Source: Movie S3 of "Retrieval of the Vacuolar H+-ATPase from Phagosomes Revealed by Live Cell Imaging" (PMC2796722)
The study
The authors film living Dictyostelium discoideum amoebae (strain AX2-214) carrying fluorescent markers, to follow how the V-ATPase, membrane lipids and actin behave on compartments that take up particles or fluid, from uptake to exocytosis.

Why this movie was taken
It is part of the basic description of a lipid probe, before it is used in later experiments. The cells express GFP-2FYVE (green), which binds the membrane lipid PI(3)P, used in mammalian phagocytes as a marker of early phagosomes, and mRFP-LimEΔ (red), a probe for filamentous actin. The movie follows a macropinosome, a compartment formed when a cell takes in fluid. It is a single two-colour overlay from live confocal imaging (Perkin-Elmer Ultra View, 100x objective), with parts of more than one cell in view. No drug treatment is described. The frames carry no clock or scale bar; the paper gives 0.5 or 1 s acquisition intervals for this microscope in general, but the interval of this movie is not stated.

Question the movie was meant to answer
Does the PI(3)P probe label a macropinosome, when and for how long relative to the actin label, and what does the compartment look like over that time?

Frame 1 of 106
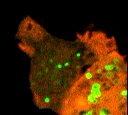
These Dictyostelium amoebae feed by drinking. In axenic strains such as AX2, known work shows that Ras and PI(3,4,5)P3 signalling patches on the plasma membrane drive a rim of actin outward into a cup, which closes and pinches off a droplet of medium as a macropinosome (PMC6304743). The actin coat then disassembles and the compartment enters the endocytic pathway, where PI 3-kinase of the Vps34 type makes PI(3)P on its cytosolic face (PMC6382210). GFP-2FYVE binds that lipid and mRFP-LimEΔ binds F-actin, so the movie can test whether the two identities overlap or follow one another.

At this moment the dimmer cell is actively ruffling at both ends: LimEΔ is concentrated in a jagged, spiky protrusion where it meets its brighter neighbour, and in the lobe and finger at its far end, whose notch could be an open cup. PI(3)P is already present on earlier endosomes, as small spots in the dimmer cell and larger, clustered vesicles in its neighbour, which probably expresses more of both probes. The protrusions themselves carry no obvious GFP-2FYVE enrichment. A small unlabelled hole in the far lobe may be enclosed fluid or just a fold, so I cannot yet identify a new macropinosome.

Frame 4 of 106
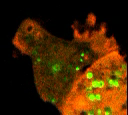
The actin cortex is still reshaping the surface to capture fluid. LimEΔ-rich projections grow from the dimmer cell's ruffle beside its neighbour, forming a crown around a gap; the outermost piece probably connects to it outside the optical section. This looks like an open macropinocytic cup cut across its rim.

At the far end of the dimmer cell, the finger and lobe have met and the notch is gone, leaving a LimEΔ-rich edge. That fits cup closure, but a ruffle folding back or leaving the plane would look the same. The small hole in this lobe has persisted and become rounder, with LimEΔ slightly stronger around it, which makes an actin-coated fluid compartment more likely than a passing fold. It has no GFP-2FYVE, so if it is a new macropinosome, it has not yet gained detectable PI(3)P.

Older PI(3)P endosomes keep shifting, probably along microtubules, and one briefly shows as a ring, confirming that the probe sits on the limiting membrane.

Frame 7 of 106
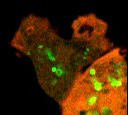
The dimmer cell has closed its actin crown, in this plane, into a continuous wall around a pocket of medium. The separate LimEΔ-rich projections join first; the wall then thickens and the irregular lumen narrows, as expected if actin polymerization at the rim drives the lips inward. A single section cannot show whether the cup is sealed above and below. The wall lacks GFP-2FYVE, so PI(3)P is not detectable during this actin-rich stage.

In the far lobe, the small hole shrinks and blurs while keeping some LimEΔ and no PI(3)P. It may be collapsing or leaving the plane, so it is now a weaker macropinosome candidate.

A PI(3)P vesicle apparently travels from this cell's margin to lie beside a ring-shaped endosome. The directed run suggests microtubule motor transport; fusion is not visible.

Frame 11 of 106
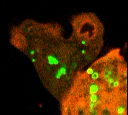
The dimmer cell now appears to be internalizing the pocket it walled off: actin is being lost from the surrounding ruffle but retained next to the enclosed fluid. LimEΔ fades through the thick outer wall, whose jagged margin becomes smooth and rounded, while a thin LimEΔ layer stays around the lumen. This fits a new macropinosome still wearing its actin coat, although sealing above and below remains unproven. The lumen has stopped narrowing and keeps its inward fold, so the membrane has not yet relaxed into a sphere.

The pocket's membrane still has no detectable GFP-2FYVE. Two small PI(3)P vesicles lie at its base, one apparently having moved there from beneath the neighbouring notch; they could be early endosomes about to meet it, but no contact or fusion is visible.

Deeper in the cell, a string of PI(3)P endosomes gathers into a compact cluster. In the far lobe, the small hole is nearly lost without a clear PI(3)P ring, while LimEΔ rounds into a patch at the corner, perhaps a ruffle cut tangentially.

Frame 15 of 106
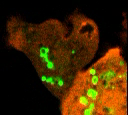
The enclosed pocket is still in its actin stage. LimEΔ keeps fading from the surrounding cytoplasm, while a thin, uneven coat remains at the lumen, strongest by the end of the interval on the side facing the surface. No GFP-2FYVE appears on its membrane, and the small PI(3)P vesicles at its base have left or gone out of plane, so the docking I considered is not supported. A diffuse new ruffle extends beside the pocket, and the neighbouring notch narrows.

The far lobe deserves a second look. A compact LimEΔ spot flares near the vanished hole, then a faint PI(3)P ring appears just inside it and shifts inward. A bright ring next joins the endosome cluster. This could be a small macropinosome losing actin, gaining PI(3)P and meeting older endosomes, but an existing endosome entering the plane would look similar.

Deeper endosomes separate into chains, probably through microtubule-based movement; contact between them does not establish fusion.

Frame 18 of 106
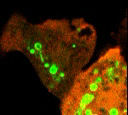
The new pocket still wears its actin coat, but a PI(3)P-positive structure now touches its edge for the first time. LimEΔ briefly strengthens in a patch on the surface-facing side, then fades to a thin, uneven layer. As it fades, a small GFP-2FYVE spot appears at the inner corner, in the cytoplasm between pocket and notch, and stays there as it brightens. It could be an early endosome docking or a first local patch of PI(3)P. The rest of the membrane is unlabelled and the lumen still irregular, so conversion has not visibly spread. This reopens the docking idea I had set aside; another small vesicle remains deeper in the cell.

Cytoplasm fills the base of the notch while a ruffle arches over it, leaving a small, nearly enclosed gap that may trap more fluid.

Among older endosomes, a thin PI(3)P-positive strand extends from the ring-shaped one, probably a tubule drawn out by motors. Adjacent endosomes deeper in the cell resolve into one round body, but fusion and overlap look alike here.

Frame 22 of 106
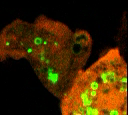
The pocket appears to begin changing from actin to PI(3)P identity. The GFP-2FYVE spot at its inner corner stays put and brightens, then loses its compact shape as faint, patchy PI(3)P label appears along the pocket's membrane. By then the LimEΔ coat has faded to little above the surrounding cytoplasm, with a thin residue on the surface-facing side, so most of the actin is lost before the lipid appears and any overlap is slight. Vps34-type kinase activity on the pocket or lipid delivered by a docked endosome could explain the change; the frames cannot separate them.

Just inside the pocket, a round fluid compartment emerges and enlarges within two frames while the irregular lumen shrinks to a crescent. Its thin PI(3)P rim, and the way one lumen grows as the other shrinks, suggest a part of the macropinosome relaxing into a sphere as its actin coat is lost. A separate macropinosome rising into the plane remains possible. A contractile vacuole is less likely if that faint rim is real.

The small gap at the notch disappears without leaving a visible vesicle there, while a broad LimEΔ-rich ruffle pushes out beside it.

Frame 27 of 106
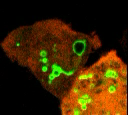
The macropinosome has switched to PI(3)P identity: within about five frames its membrane goes from a faint rim to a complete GFP-2FYVE ring, with no distinct LimEΔ coat left. Actin therefore comes first, with little overlap. The growing rim makes a contractile vacuole very unlikely. The label rises around the whole membrane, as local Vps34-type synthesis would give, but lipid delivered at one point could also spread around so small a compartment between frames, so the source is not settled.

The crescent lumen collapses into a small PI(3)P-positive patch that ends up against the ring's outer shoulder. That favours one compartment consolidating, although two macropinosomes meeting would look similar.

The compartment first swells into an oval about half as long again as it is wide, is drawn into a teardrop with a faint PI(3)P strand trailing from its inward tip, then becomes rounder and smaller in section. Motors pulling along microtubules could do this. The deeper endosome cluster then extends a long PI(3)P-rich tubule toward that base, but no join is visible. Outside, a fresh LimEΔ-rich ruffle emerges beyond the macropinosome.

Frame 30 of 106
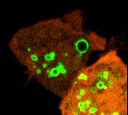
The new macropinosome now settles into a taut early endosome with a uniform PI(3)P coat. It passes from teardrop to near-perfect sphere while its GFP-2FYVE ring brightens by more than a third and evens out, and no LimEΔ coat returns. The small patch on its outer shoulder is lost as the ring smooths, so that remnant was probably absorbed, although it may have left the plane. A thin PI(3)P strand reappears at the inward tip, then shortens to a faint stub. It could be a tubule removing surplus membrane, which would help the compartment round up, or membrane pulled briefly by a motor.

The long tubule from the deeper endosomes withdraws within one frame without joining the macropinosome, so there is still no evidence of delivery from that cluster. Neighbouring endosomes keep rearranging, some again showing as clear rings.

The cell's far end retracts, while its margin bears fine strands that could be retraction fibres or filopodia. A broad, thin new ruffle rises near the macropinosome and the existing one spreads. Fresh actin-driven protrusion thus continues independently of the older compartment.

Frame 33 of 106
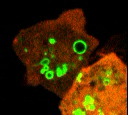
The macropinosome stays a PI(3)P-coated sphere without LimEΔ, but its membrane is still being worked on. Its ring is no dimmer and the sphere no smaller, while the faint stub at its inward tip lengthens within one frame into a curved PI(3)P tubule. One frame later, only a small PI(3)P spot remains, separated from the ring in this plane. This fits a tubule pinching off to return surplus membrane to the cell, as sorting complexes do on other early endosomes. Tubule retraction beside an incoming vesicle would look similar.

Among the deeper endosomes, a crowded cluster separates into a distinct ring and an elongated pair, as smaller rings gather beside that ring. Their separation shows that at least some of those contacts were not fusion. Another endosome probably enters the plane farther out.

At the cell's far end, a thin lobe spreads where the fine strands stood, so some of them were probably filopodia. The ruffle beside the macropinosome shortens to a point while the broader one expands.

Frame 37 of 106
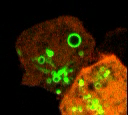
The macropinosome is holding its early-endosome identity and is still enriching it: its spherical membrane stays fully coated, its PI(3)P signal creeps up by about a fifth, and there is no clear change in size, no LimEΔ coat and no new tubule. It drifts toward the base of the broad ruffle as that ruffle retracts and the cell margin rounds, so cell-shape change may carry it as much as motors do.

The small PI(3)P spot beside it brightens into a round vesicle and does not rejoin the ring. That fits a pinched-off tubule rounding up, but the brightening equally suits a separate endosome entering the plane. Similar vesicles then appear nearby, so its later path is uncertain and recycling remains unproven.

The deeper endosomes are much more mobile. The distinct ring regains contact with the elongated pair, and the cluster later branches, with faint PI(3)P strands nearby that suggest motor-drawn tubules. One vesicle apparently leaves the group and runs along the cell margin toward the neighbour, consistent with directed transport; no fusion with the macropinosome is visible. In the neighbour, a small space lacking both labels has opened and is darkening.

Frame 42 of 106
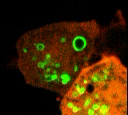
The macropinosome remains in its PI(3)P-positive, actin-free stage: its GFP-2FYVE ring is complete and bright, with no LimEΔ coat and no clear loss of volume. Late in the interval the membrane briefly draws to a small point on its cytoplasmic side and the sphere becomes slightly oval. That could be a motor pull or the start of a tubule, but none extends.

A bright PI(3)P vesicle moves from the older endosomes toward the macropinosome, then stalls short of it and fades, probably leaving the plane, so delivery is again unproven. The small vesicle I suspected was a pinched-off tubule also disappears, leaving its fate unknown. Deeper down, the large ring separates from its cluster and the remainder packs into a compact lobed group, which again suggests reversible contact.

The cell's far end smooths as its lobe withdraws. A third, much fainter cell now lies against the side nearest the macropinosome and raises its own LimEΔ-rich spike. In the neighbour, the round compartment without either label more than doubles in section, as a filling contractile vacuole would.

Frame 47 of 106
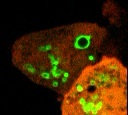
The macropinosome may now be receiving small PI(3)P endosomes, the strongest sign so far of endosomal delivery. A faint vesicle, probably the one I described as stalling and fading, approaches the sphere, touches it, and resolves as a small ring on its shoulder. Within two more frames the small ring is no longer separate, and the PI(3)P coat thickens and becomes lumpy, then is drawn into corners on opposite sides. Docking followed by fusion could produce this, but vesicles flattened against the membrane, or short tubules forming, would look similar. The lumen keeps its size and no LimEΔ coat returns.

The older endosomes' compact group loosens into separate rings, then partly regathers into a chain, confirming that clustering there is largely reversible. One vesicle apparently leaves along the margin facing the neighbour and stops short of the macropinosome, consistent with motor transport.

The cell's far end extends a thin lobe, then rounds. The faint third cell's LimEΔ-rich projection briefly encloses a gap before becoming a diffuse patch; whether it captured fluid is unclear, and this is not uptake by the dimmer cell.

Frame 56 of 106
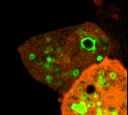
The macropinosome keeps its PI(3)P identity while its membrane is repeatedly pulled and reshaped. Its corners shift from the inward side, where the ring becomes an oval with a pointed tip, to the side facing the neighbour, and it ends angular with a thinner, more even coat. Transient tugging by several motors, or short tubules starting and failing, would explain this. Lumpy label thinning without clear lumen loss fits absorption or departure of the attached endosomes, so fusion remains unproven.

Small PI(3)P vesicles and an elongated PI(3)P structure appear between the macropinosome and the cell margin; they may be arriving endosomes or released tubules. Faint LimEΔ streaks appear near its inward shoulder, possibly local actin, but no coat re-forms.

The older endosomes disperse into single rings, then many abruptly dim, probably by leaving the plane rather than losing PI(3)P. The cell's far lobe extends, then retracts to a point. The neighbour's unlabelled compartment keeps enlarging, by about two fifths in section, without discharging, which continues to fit a slowly filling contractile vacuole.

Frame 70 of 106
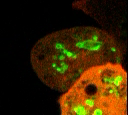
The macropinosome stops behaving as a taut sphere and becomes a slack, deformable sac that still carries PI(3)P. Its lumen keeps its size for the first few frames, then the sac is drawn into a teardrop with a faint GFP-2FYVE strand pointing toward the deeper endosomes. A thick PI(3)P tubule then joins its outer side toward the cell margin; a separate strand lay there just before, so this could be an existing tubular endosome connecting rather than new outgrowth. The compartment next stretches into a spindle whose lumen is increasingly covered by PI(3)P label. Other Dictyostelium macropinosomes tubulate and shrink, concentrating their contents, while they carry PI(3)P (PMC6304743), so loss of water plus motor pulling would explain the slackening. A section grazing the membrane of a long, tilted sac would also hide the lumen, so fluid loss is not shown here. No LimEΔ coat returns.

Bright PI(3)P vesicles collect near the inward tip, but fusion is not visible. Meanwhile the cell withdraws its pointed lobe, rounds up, and forms a small unlabelled vacuole near that end. The neighbour's unlabelled compartment grows by nearly half again in section, strengthening the case for a filling contractile vacuole.

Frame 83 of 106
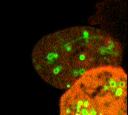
The macropinosome now abandons its single-sac form and draws out into PI(3)P-rich tubules. Its lumen first shows again as a teardrop with a tail reaching the deeper endosomes, so the sac had not emptied. It then folds and narrows, appears as a long tubule with a small ring attached, and becomes a curved tube spanning much of the cell. Within a few frames, the plane shows shorter pieces instead: a thin strand, a bright vesicle and a dim outer patch. Opposed motor pulling on slack membrane would explain the tubes; whether the membrane has divided, or the pieces remain connected outside the plane, cannot be told. GFP-2FYVE persists on the tubules, so reshaping precedes any clear PI(3)P loss, and no LimEΔ coat returns.

The neighbour's unlabelled compartment shrinks and vanishes within two frames, and irregular dark spaces later occupy its place. After its steady enlargement, this strongly suggests contractile vacuole discharge and refilling, although no pore is visible. The dimmer cell's small unlabelled vacuole disappears just as abruptly one frame later and is probably its own contractile vacuole.

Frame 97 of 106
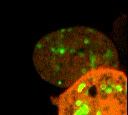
The PI(3)P-positive network, probably including remains of the macropinosome, keeps alternating between tubules and vesicles, and no large round macropinosome persists. A long tubule reappears across the cell from a bright vesicle, so the pieces seen just before were probably still connected or briefly out of plane. The tubule then shortens, becomes beaded, and gathers into a branched cluster before mostly small spots remain. Motor pulling followed by fission fits, but mixing with older endosomes now prevents reliable tracing. A thin, C-shaped PI(3)P structure near the neighbour, then a straight strand, may be a slack remnant.

Bright PI(3)P structures occupy about half as much of the cell's section by the end, lowest in the last frame, although crisp rings were present one frame earlier. The diffuse probe in the cytoplasm is unchanged, so movement out of plane and smaller endosomes are more likely than bleaching; lipid turnover cannot be excluded. The cell stays smooth, without strong LimEΔ ruffles, so new uptake appears to have paused here.

In the neighbour, irregular dark spaces merge into one round, unlabelled vacuole, strengthening the case for a refilling contractile vacuole, and a small LimEΔ-rich knob buds from its surface.

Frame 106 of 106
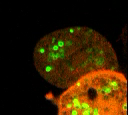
The dimmer cell's PI(3)P endosomes now appear mainly as small, separate vesicles gathered on the side away from its neighbour, with no large macropinosome or long tubule left. Several resolve as crisp GFP-2FYVE rings, so small fluid-filled endosomes persist. They brighten and dim from frame to frame without a lasting fall, as expected of vesicles moving through the plane rather than of general PI(3)P loss. Fainter patches near the neighbour shift and thin out; these could be macropinosome remnants losing lipid or leaving focus, but their origin cannot be traced.

One small PI(3)P vesicle slides along the margin toward the contact, then fades. A spot appears in the neighbour's cortex while it is still visible, so this is not transfer between cells.

The dimmer cell makes no new ruffle; the neighbour's LimEΔ-rich knob narrows onto a thin stalk, and its presumed contractile vacuole persists without discharging.

Overall, the macropinosome lost most of its actin coat before its PI(3)P ring formed, with slight overlap, and kept that label for at least some 55 frames, through tubulation. The movie does not show when PI(3)P is lost.

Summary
Dictyostelium drinks by closing actin-rich ruffles around medium; the resulting macropinosome then exchanges its actin coat for endosomal membrane lipids. In the dimmer cell, LimEΔ-rich projections join around a pocket of medium by frame 7. LimEΔ fades from the outer wall from frame 7 to about 17, while a coat on the lumen stays strong through frame 16 and is close to the cytoplasmic level by frames 19–21. A PI(3)P spot appears at the pocket's edge at frame 17, a faint, patchy rim follows at frames 21–22, and a complete GFP-2FYVE ring without distinct LimEΔ is present by frame 27, brightening to a plateau near frame 37. The sphere keeps its size through about frame 61, although it is tugged into corners from frame 47, probably by motors. It slackens by frame 70 and draws into PI(3)P-rich tubules by frame 83. Probable remnants become mixed with older endosomes by frame 97, and only small vesicles and faint patches remain at frame 106. Throughout, older PI(3)P endosomes cluster and separate reversibly. The interval is unstated, so frames cannot be converted to seconds.

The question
Partly answered. GFP-2FYVE clearly labels the macropinosome membrane. Its pocket lacks detectable PI(3)P while actin-coated (frames 7–16), gains a spot at frame 17, a rim at frames 21–22 when little LimEΔ is left, and a full PI(3)P ring by frame 27 (still bright at frame 61). PI(3)P therefore follows actin with little overlap, although a second macropinosome entering the plane around frame 21 is not excluded. The same order is seen in the paper's movie of bacterial phagosomes with the same markers, where the LimEΔ coat fades before an even PI(3)P rim appears, and possibly in a small compartment in this cell's far lobe (frames 12–15). The compartment begins as an irregular lumen, becomes a sphere, then slackens and tubulates, with label retained through at least frame 83, roughly 55–60 frames. Total duration is unresolved, because identity is lost before PI(3)P loss can be seen and the time base is unknown.

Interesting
First, the macropinosome slackens and tubulates while still PI(3)P-positive and without an actin coat (frames 62–83). In Dictyostelium, macropinosomes shrink and tubulate during their PI(3)P stage, concentrating their contents (PMC6304743), so water loss plus motor pulling is plausible. Tubulation is fairly certain; fluid loss, mechanism and fission are not, and pieces that seemed separate at frame 83 formed a tube again at frame 85. Volumetric imaging with a fluid dye, with and without microtubule depolymerization, would test this.

Second, PI(3)P starts as a local spot at the pocket's edge (frames 17–20), and a small ring later merges visually with the sphere (frames 44–47) without enlarging its lumen. Early endosomes might deliver lipid or kinase; early macropinosomes are known to fuse with smaller, older ones (PMC8980073). Confidence is low, since local synthesis or overlap would look similar, and the bacterial phagosome shows no obvious starting spot. Pre-loading older endosomes with a second dye, and acute Vps34 inhibition, could separate these.

Third, the neighbour's vacuole, lacking PI(3)P label, appears at frame 33, enlarges steadily to about frame 72, vanishes by frame 74 and re-forms from irregular spaces (frames 82–92). A smaller unlabelled vacuole in the dimmer cell appears near frame 65 and is gone at frame 75. Both are probably contractile vacuoles, which fill and then expel their water (PMC7262877), meaning this membrane stays distinct from PI(3)P endosomes. Confidence is fairly high for the neighbour's and moderate for the smaller one; a dajumin marker and osmotic shifts would test it.

